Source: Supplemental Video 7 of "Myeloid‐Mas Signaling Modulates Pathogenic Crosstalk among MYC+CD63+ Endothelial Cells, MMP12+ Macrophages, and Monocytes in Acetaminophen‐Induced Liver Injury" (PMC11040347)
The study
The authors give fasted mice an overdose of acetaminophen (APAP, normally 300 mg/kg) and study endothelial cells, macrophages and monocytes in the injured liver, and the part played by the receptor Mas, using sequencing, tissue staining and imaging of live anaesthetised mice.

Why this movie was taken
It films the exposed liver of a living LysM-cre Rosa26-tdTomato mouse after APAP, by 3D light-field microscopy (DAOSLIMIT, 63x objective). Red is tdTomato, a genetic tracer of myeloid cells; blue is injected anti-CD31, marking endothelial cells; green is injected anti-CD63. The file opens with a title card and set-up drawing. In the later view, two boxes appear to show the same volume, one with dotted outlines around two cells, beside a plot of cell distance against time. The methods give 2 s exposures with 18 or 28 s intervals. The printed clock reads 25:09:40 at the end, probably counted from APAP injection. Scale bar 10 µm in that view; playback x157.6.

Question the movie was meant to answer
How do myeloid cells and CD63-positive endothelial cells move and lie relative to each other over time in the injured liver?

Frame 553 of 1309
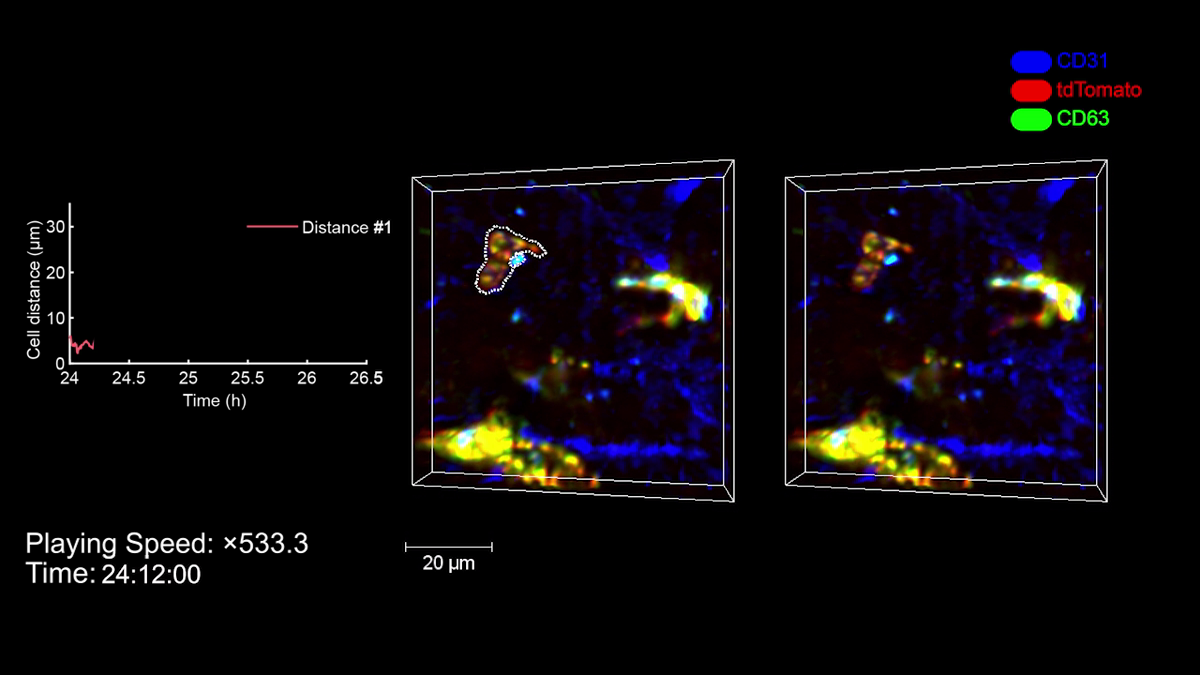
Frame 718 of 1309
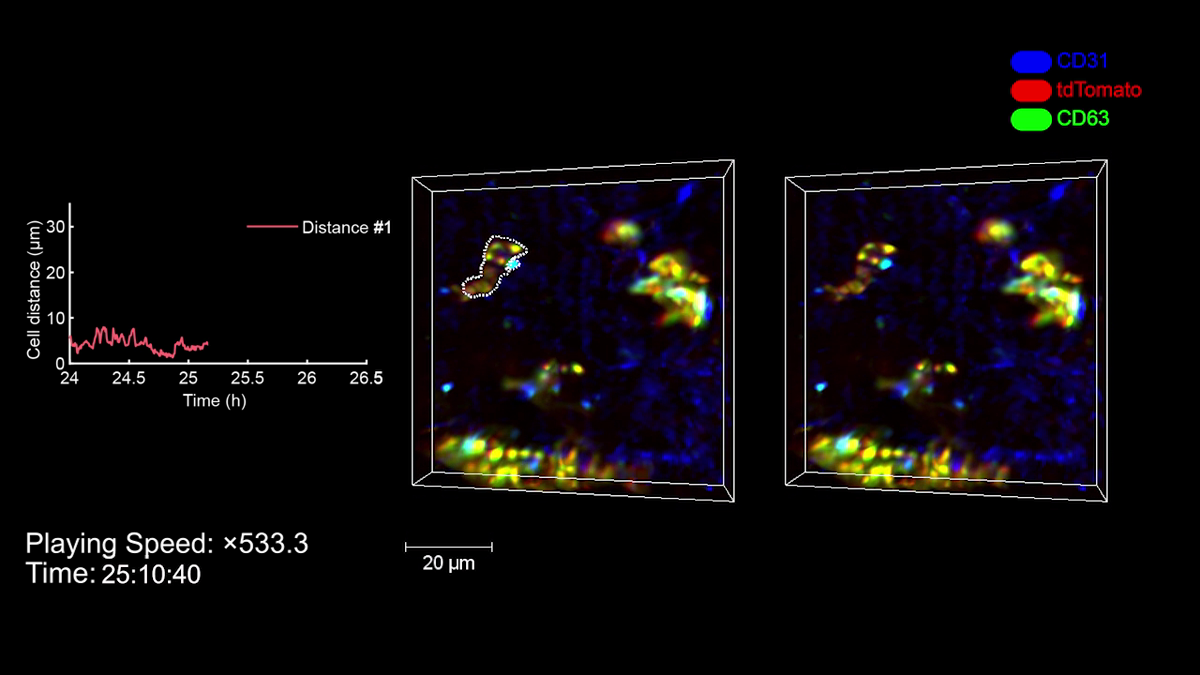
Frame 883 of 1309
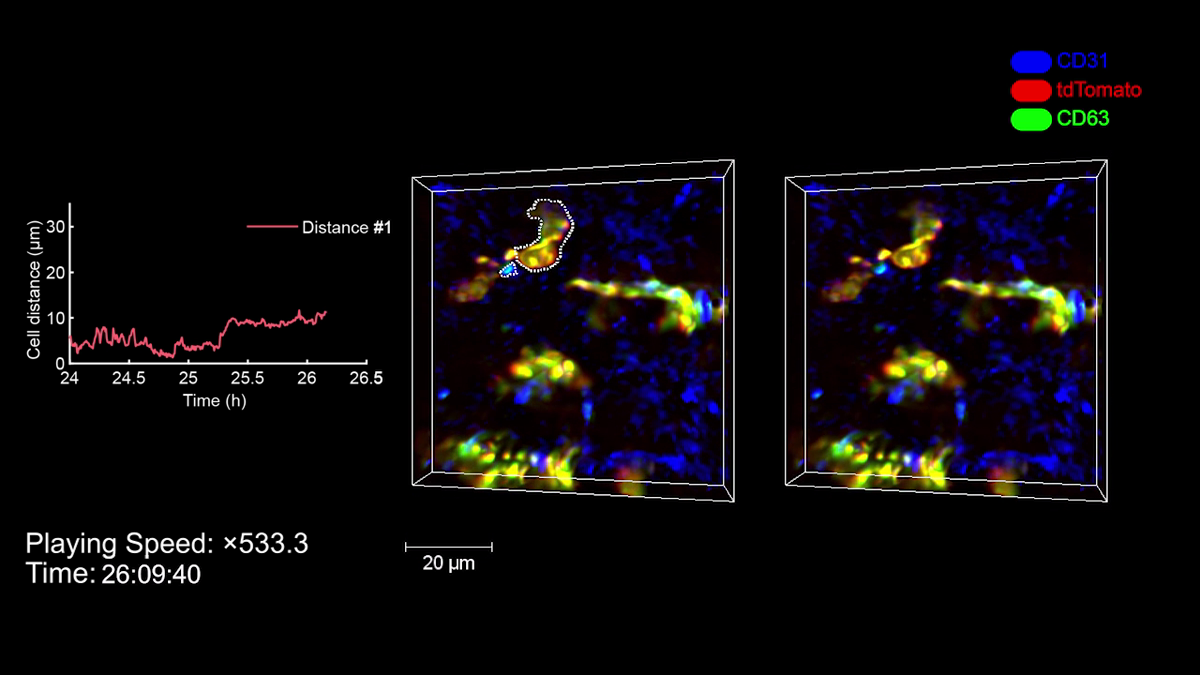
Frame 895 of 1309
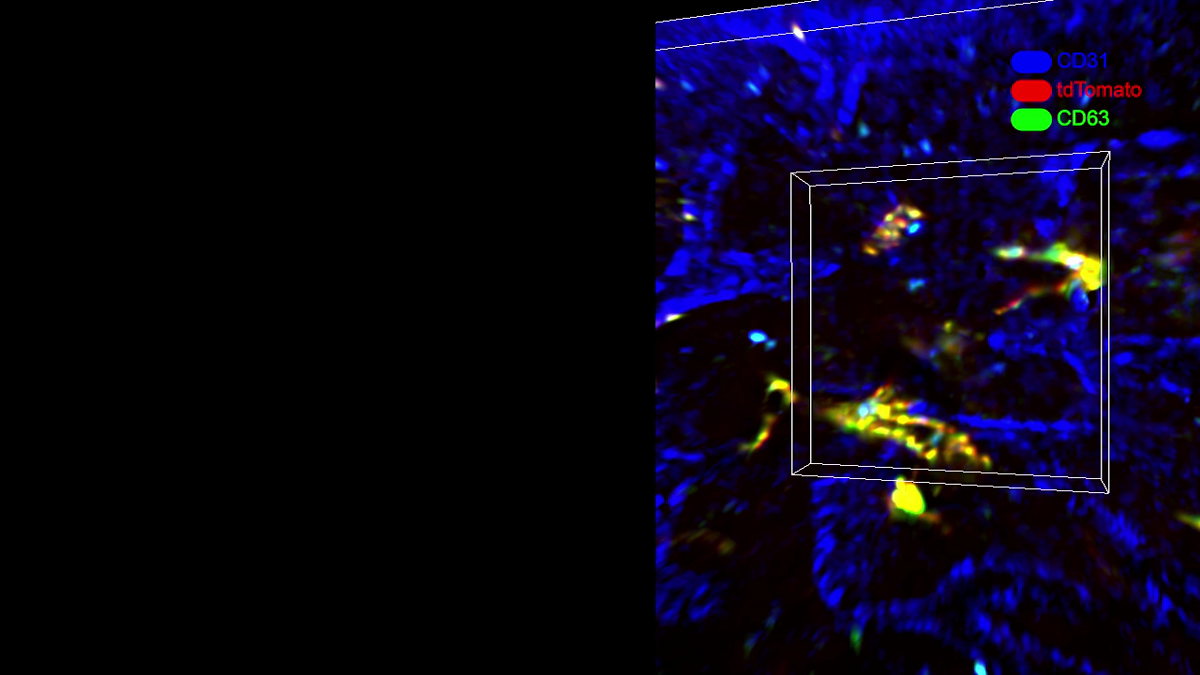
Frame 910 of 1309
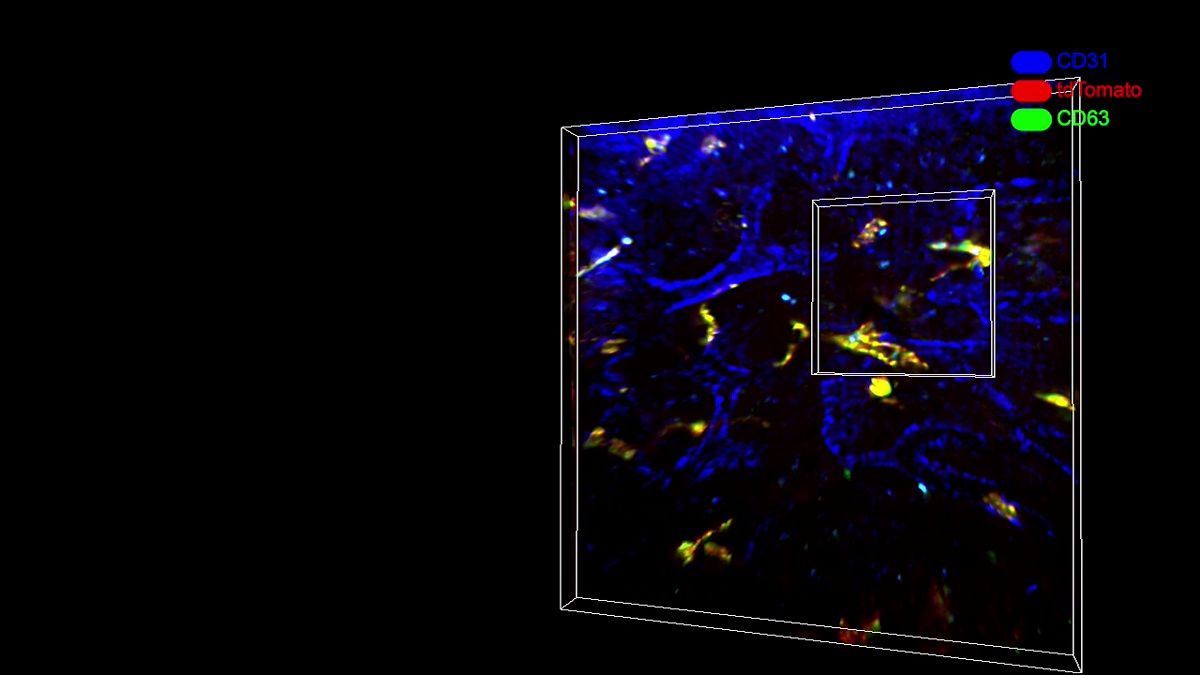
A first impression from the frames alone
Both CD63-positive endothelial partners are compact spots only a few micrometres wide. Seen: against the scale bars both partners are roughly 4 µm across in projection, compact and nearly fixed for 31 min to over 2 h. Established: sinusoidal endothelial cells are thin and much longer than this. Platelets and small aggregates also carry CD31 and, when activated, CD63, and platelets accumulate in the liver in acetaminophen injury. Inference: the spots may be bright subregions of endothelial cells, endothelial nuclear bulges or blebs, adherent activated platelets, or fragments. If platelets, myeloid cells would be docking on microthrombi, changing the movie's meaning.

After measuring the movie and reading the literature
Outlined endothelial "cells" are micrometre-sized spots of unknown identity
In this film of a living, paracetamol-injured mouse liver, the two objects outlined as endothelial partner cells are compact spots only about 2-4 micrometres across, too small to be whole vessel-lining cells, but nothing stained here can tell whether they are patches of such cells, small clumps of platelets, or debris.

The movie plots the distance between a myeloid cell and a 'CD63+ endothelial cell'. What that second object is cannot be settled here: there is no platelet marker and no endothelial reporter, and the only test I could make of its connection to endothelium was inconclusive.

What is seen is its size. In 2 of 2 outlined pairs the partner is a compact spot: 3.0 x 1.8 µm for #1 over 130 frames and 4.0 x 2.7 µm for #2 over 100 frames. Myeloid cells in the same images measure 12-26 µm, so long cells are detectable. Whole sinusoidal endothelial cells are much larger (established), so at most part of such a cell is visible.

Both spots move with the tissue. #1 travels up to 13 µm on screen, following drift; against a neighbouring spot it stays within 2 µm, though background registration leaves up to 4.6 µm.

I first read the CD31 around the spots as absent. A stricter check does not bear that out. The ring around #1 is brighter than random in 25 of 44 frames, which is chance; #2 is brighter in 2 of 34, but visible vessels themselves barely pass in that view. In Video 5 the outlined partners are larger, 4-8 µm, and 7 of 8 readings around them are CD31-rich, which favours endothelium or at least contact with it. Small spots repeat clearly only in Video 6.

Two explanations are level, at about 35% each. Activated platelets fit the size and markers, and they gather on Kupffer cells after acetaminophen; #2 touches a cell labelled Kupffer. But the opened intravital work was at 3 h, and more spots near myeloid cells (46 of 82 repeated detections, against 20-27% of area) is expected simply because both lie in sinusoids. A patch, bleb or remnant of an endothelial cell fits the anchoring, the Video 5 pattern and the paper's sections, where CD63 lies in CD31+MYC+ cells, although those patches look larger. Injected-antibody uptake is about 18%; few spots in vehicle liver (Fig 1H) speaks against it without excluding it.

The paper shows these spots in Fig 6B as endothelial cells; I found no size criterion and no platelet discussion. Its wider claim of CD63+ endothelium rests on sections, RNA and flow and is not overturned. Platelets on Kupffer cells after acetaminophen are already known; what remains new is only that these two partners are a few micrometres wide and unidentified. CD41 or CD42 with a Cdh5 reporter would decide.

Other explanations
(B) Bright patch, bulge, bleb or remnant of an endothelial cell, about 35%. For: moves with tissue; #1's surrounding CD31 is at chance, not depleted; Video 5 partners sit on CD31-rich vessels; Figs S3D and S16G show CD63 in CD31+MYC+ cells in sections. Against: in S3D the CD63 patches look about 5-13 µm by eye against the 20 µm bar, larger than #1; #2's surroundings are CD31-poor in 32 of 34 frames, in a weak test.
(C) Antibody uptake or aggregates, about 18%. For: both labels were injected; the intravital passage names no Fc block or isotype control; Kupffer cells show both colours. Against: few spots in vehicle and AVE0991 stills, Fig 1H, not decisive because injured liver may take up more antibody.
(D) Leukocyte fragments, vesicles or apoptotic bodies, about 10%; in Video 6 some CD63 spots sit on one side of a rounder CD31 body.
(E) Autofluorescence or bleed-through, about 2%; #1 has little red, under unknown display scaling.

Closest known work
PMC8233036 (opened), nearest: CD41 intravital imaging shows more platelets in mouse liver about 3 h after APAP, and platelets adhering to Kupffer cells. Same: model, organ. Differs: identity shown by CD41, 3 h rather than 24 h, no CD63.
PMC7176690 (opened): CD41+ platelets colocalise with podoplanin+ macrophages in APAP-injured liver; fixed tissue.
PMC6037710 (opened): CD31 constitutive, CD63 activation-induced on human platelets in vitro.
PMC11040347 (source, opened): same spots, called endothelial cells.
Left as new: only the measurement that 2 of 2 outlined partners in this movie are 2-4 µm. Seven searches found no paper questioning their identity.

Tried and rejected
Whole endothelial cell displayed: not supported by size. 'Nearly fixed' in raw coordinates: wrong for #1. My earlier claim that CD31 does not continue away from either spot: withdrawn for #1 (25 of 44 frames above random) and weak for #2, since the vessel control barely passes. My earlier claim of repetition in 2 of 2 movies: narrowed to 1 of 2, because Video 5 partners are larger and CD31-surrounded. Closeness to myeloid cells (46 of 82): not discriminating. First tracker run crashed on the dim neighbour and was replaced. Box lines caught in Video 6 segmentation (28.7 and 26.4 µm entries) ignored. Spot number over time gave no usable trend as the view rotates. Axial size not measurable in a rendered projection.

